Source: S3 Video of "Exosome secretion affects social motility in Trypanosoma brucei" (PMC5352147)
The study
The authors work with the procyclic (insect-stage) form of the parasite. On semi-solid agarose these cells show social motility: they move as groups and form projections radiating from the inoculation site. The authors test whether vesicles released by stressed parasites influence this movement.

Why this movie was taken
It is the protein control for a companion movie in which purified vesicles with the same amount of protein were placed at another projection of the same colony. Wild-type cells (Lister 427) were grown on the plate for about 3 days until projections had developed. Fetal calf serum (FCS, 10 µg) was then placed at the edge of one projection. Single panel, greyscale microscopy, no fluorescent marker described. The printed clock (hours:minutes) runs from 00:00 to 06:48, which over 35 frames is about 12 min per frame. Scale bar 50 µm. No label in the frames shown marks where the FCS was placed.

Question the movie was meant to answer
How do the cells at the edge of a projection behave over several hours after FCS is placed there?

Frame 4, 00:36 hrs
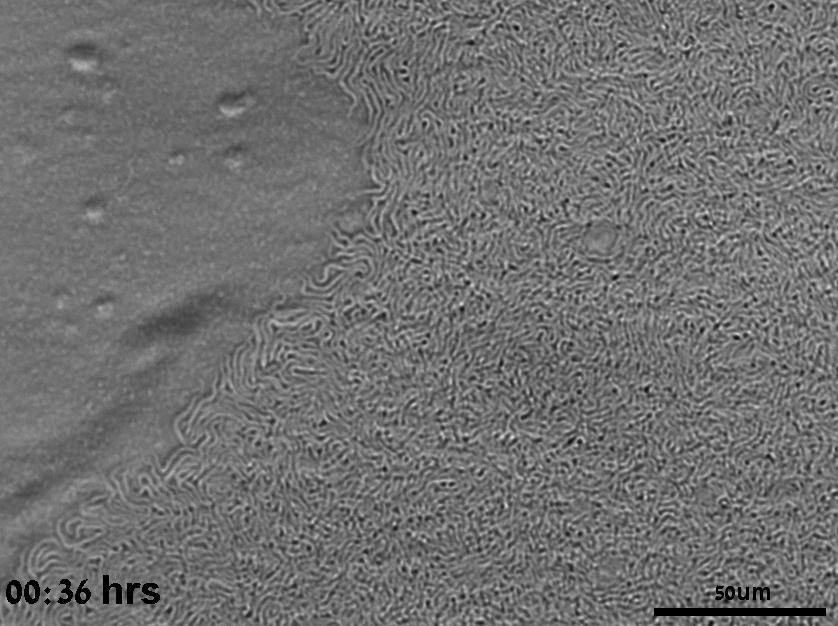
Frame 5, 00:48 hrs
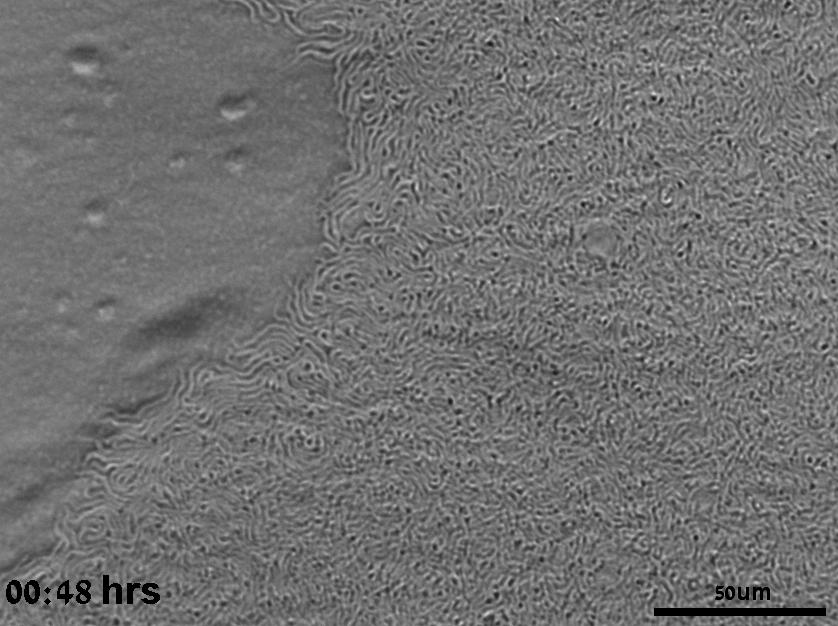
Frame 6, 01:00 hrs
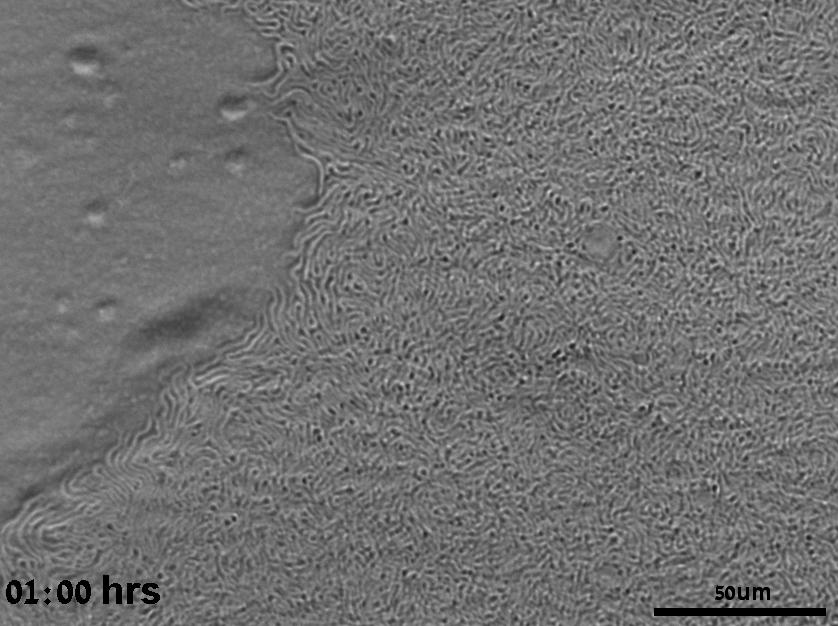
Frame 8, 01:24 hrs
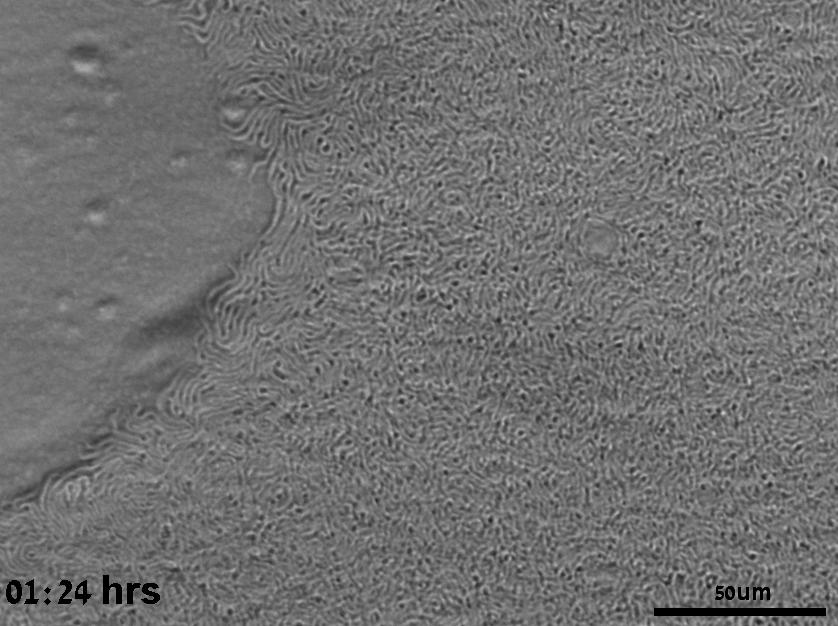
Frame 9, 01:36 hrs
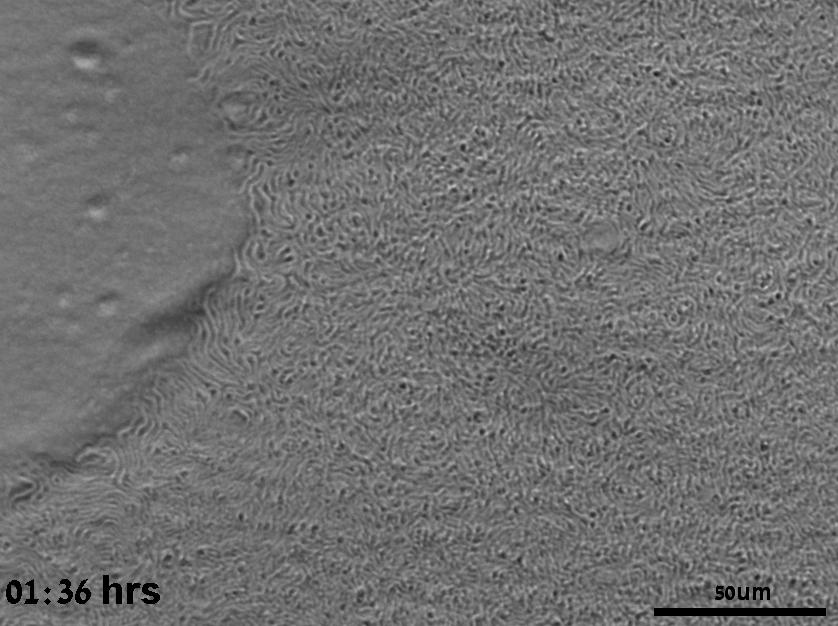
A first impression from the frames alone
The front alternates between pushing and withdrawing, with neighbouring stretches out of step. Seen: stretches of rim some tens of micrometres long gain several micrometres and then give them back within one or a few 12-minute frames. The lower flank or corner lies back at 02:36, 03:24, 04:48 and 06:36, and is out again at 02:48, 03:36, 05:00 and 06:48, often while a neighbour holds or does the opposite. The pulses continue after net advance has nearly stopped. Inference: swimmers may load an elastic fluid boundary that relaxes when they turn back, with conservation of fluid or cells coupling neighbours. Many swings last only one or two frames, so the true rhythm may be faster and aliased.

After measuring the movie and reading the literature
Parasite colony edge jitters, but not in opposition
In one movie the edge of a trypanosome colony sometimes draws back a few micrometres and usually returns by the next picture 12 minutes later, but neighbouring stretches do not systematically oppose each other, and out-and-back movement at such edges was described in 2010.

A projection of procyclic trypanosomes is a dense layer of swimmers held in a thin fluid film. The first reader saw its rim push and withdraw with neighbours out of step, and suggested an elastic boundary coupled by conservation of fluid or cells. The opposition came out against that reading, and the cause cannot be tested from frames 12 minutes apart.

Seen: the cell-occupied edge does withdraw and return. In four rim sectors, 10 of 120 steps were retreats over 2 um at all three thresholds, and 8 of those 10 regained at least half by the next frame. After advance slowed the count is 4 of 64, with 3 regained. So sector-scale withdrawals are real but infrequent. A synthetic rim held still but filled with the movie's own texture gave 0 of 68 such retreats, while an imposed 4 um shift was detected. Alignment is the weaker link: the field drifts by up to 10 px and jumps vertically, and two of the ten retreats fall on jump frames. Three named times hold; at 06:36 the flank and middle withdraw, not the corner.

At the ten retreats, adjacent sectors were opposite 3 times, moved the same way 5 and held 6. Mid-flank and flank-corner steps were opposite in only 7 and 6 of 21; upper-mid in 13 of 21, not above chance. Correlation along the rim fades by about 17-28 um, and displacement hardly grows with lag. These are bounded, short-ranged fluctuations, undersampled in time; no rhythm can be claimed.

S4, with vesicles, shows larger alternations within a net retreat, so they are not specific to serum. S5, a migrating tip, advances steadily, which speaks against universal swings, though its pixels are coarse.

Inferred: excursions of cells at a soft fluid edge. Oberholzer 2010, the nearest paper opened, already describes peripheral cells moving out and back, an undulating periphery and free out-and-back movement on projection flanks. Krueger 2021 describes cells halted at the fluid border and reversing, with group pushing only rare. An elastic recoil remains possible: perpendicular cells are weakly associated with outward steps before and inward steps after, but in 4 of 12 uncorrected tests and with no link to rim position.

The source paper does not discuss these reversals; Fig 12A shows five stills and Fig 11B end-point distances. What remains is a measured background in one serum control: single-frame retreats of several micrometres occur without vesicles, so only sustained withdrawal should count as repulsion.

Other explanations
1. Elastic fluid boundary loaded by swimmers: possible, about 15% as the main cause. For: next-frame recovery in 8 of 10 sector retreats (also expected of any bounded fluctuation); weak link of perpendicular cells with an outward step before (rho 0.12-0.14, p about 0.01) and an inward step after (rho about -0.12, p 0.02-0.05) in frames 18-35. Against: 12 uncorrected tests, only 4 at p<0.05; no link with rim position (p 0.07-0.47).
2. Conservation coupling making neighbours opposite: disfavoured; opposite in 3 of 14 adjacent comparisons, mid-flank and flank-corner co-move. Upper-mid is opposite in 13 of 21, not above chance. Exchange with areas outside the field untested.
3. Stage or alignment error: real, up to 10 px before correction. Two of 10 retreats (frames 9, 26) fall on jump frames. Cannot explain corner -4 with mid +1 um at 03:24. About 5% as sole cause.
4. Segmentation: visible single-ray spikes, but 0 of 68 false sector retreats in the control. Under 5% as sole cause.
5. Humidity or imbibition cycles: would be common-mode. Positive sector correlations and a frame-to-frame alternation of advance counts in frames 13-24 allow a partial shared component; untested, about 5-10%.

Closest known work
Nearest: PMC2813273 (opened at keyword passages), Oberholzer 2010. Same organism and assay: peripheral cells move out and back, undulating periphery, cells on the lateral edge of projections move out and back, pseudopods between groups break down and reform. Left as new: only a rim-position time series with size, range and neighbour correlation in one movie.
PMC7987620 (opened at keyword passages): cells halted by the fluid border reverse; an aligned group only rarely pushes the border, which counts against frequent collective pushing. No give-back in passages read.
PMC13489481 (opened at keyword passages): model with recovering boundary; no measured pulses in passages read.
PMC5039690 (opened at keyword passages): simulated soft vesicles filled with active particles fluctuate in shape; generic analogue.
PMC11653114, PMC7426175, PMC4616241, PMC6299137: abstracts or openings only.

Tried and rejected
Low-pass whole-field registration erred by up to about 3 px against fixed marks (a check vs 22); replaced, conclusions unchanged. Opposition of neighbours: not found. Rhythm: none resolvable; lag-1 step anticorrelation (about -0.1 to -0.75 by sector) is what bounded noise gives. Orientation as driver: weak, 4 of 12 tests at p<0.05. First version of the synthetic control failed for one or more frames (NaN); repaired in a check. S5 as negative control: too coarse, step SD 28.8 um from outliers.

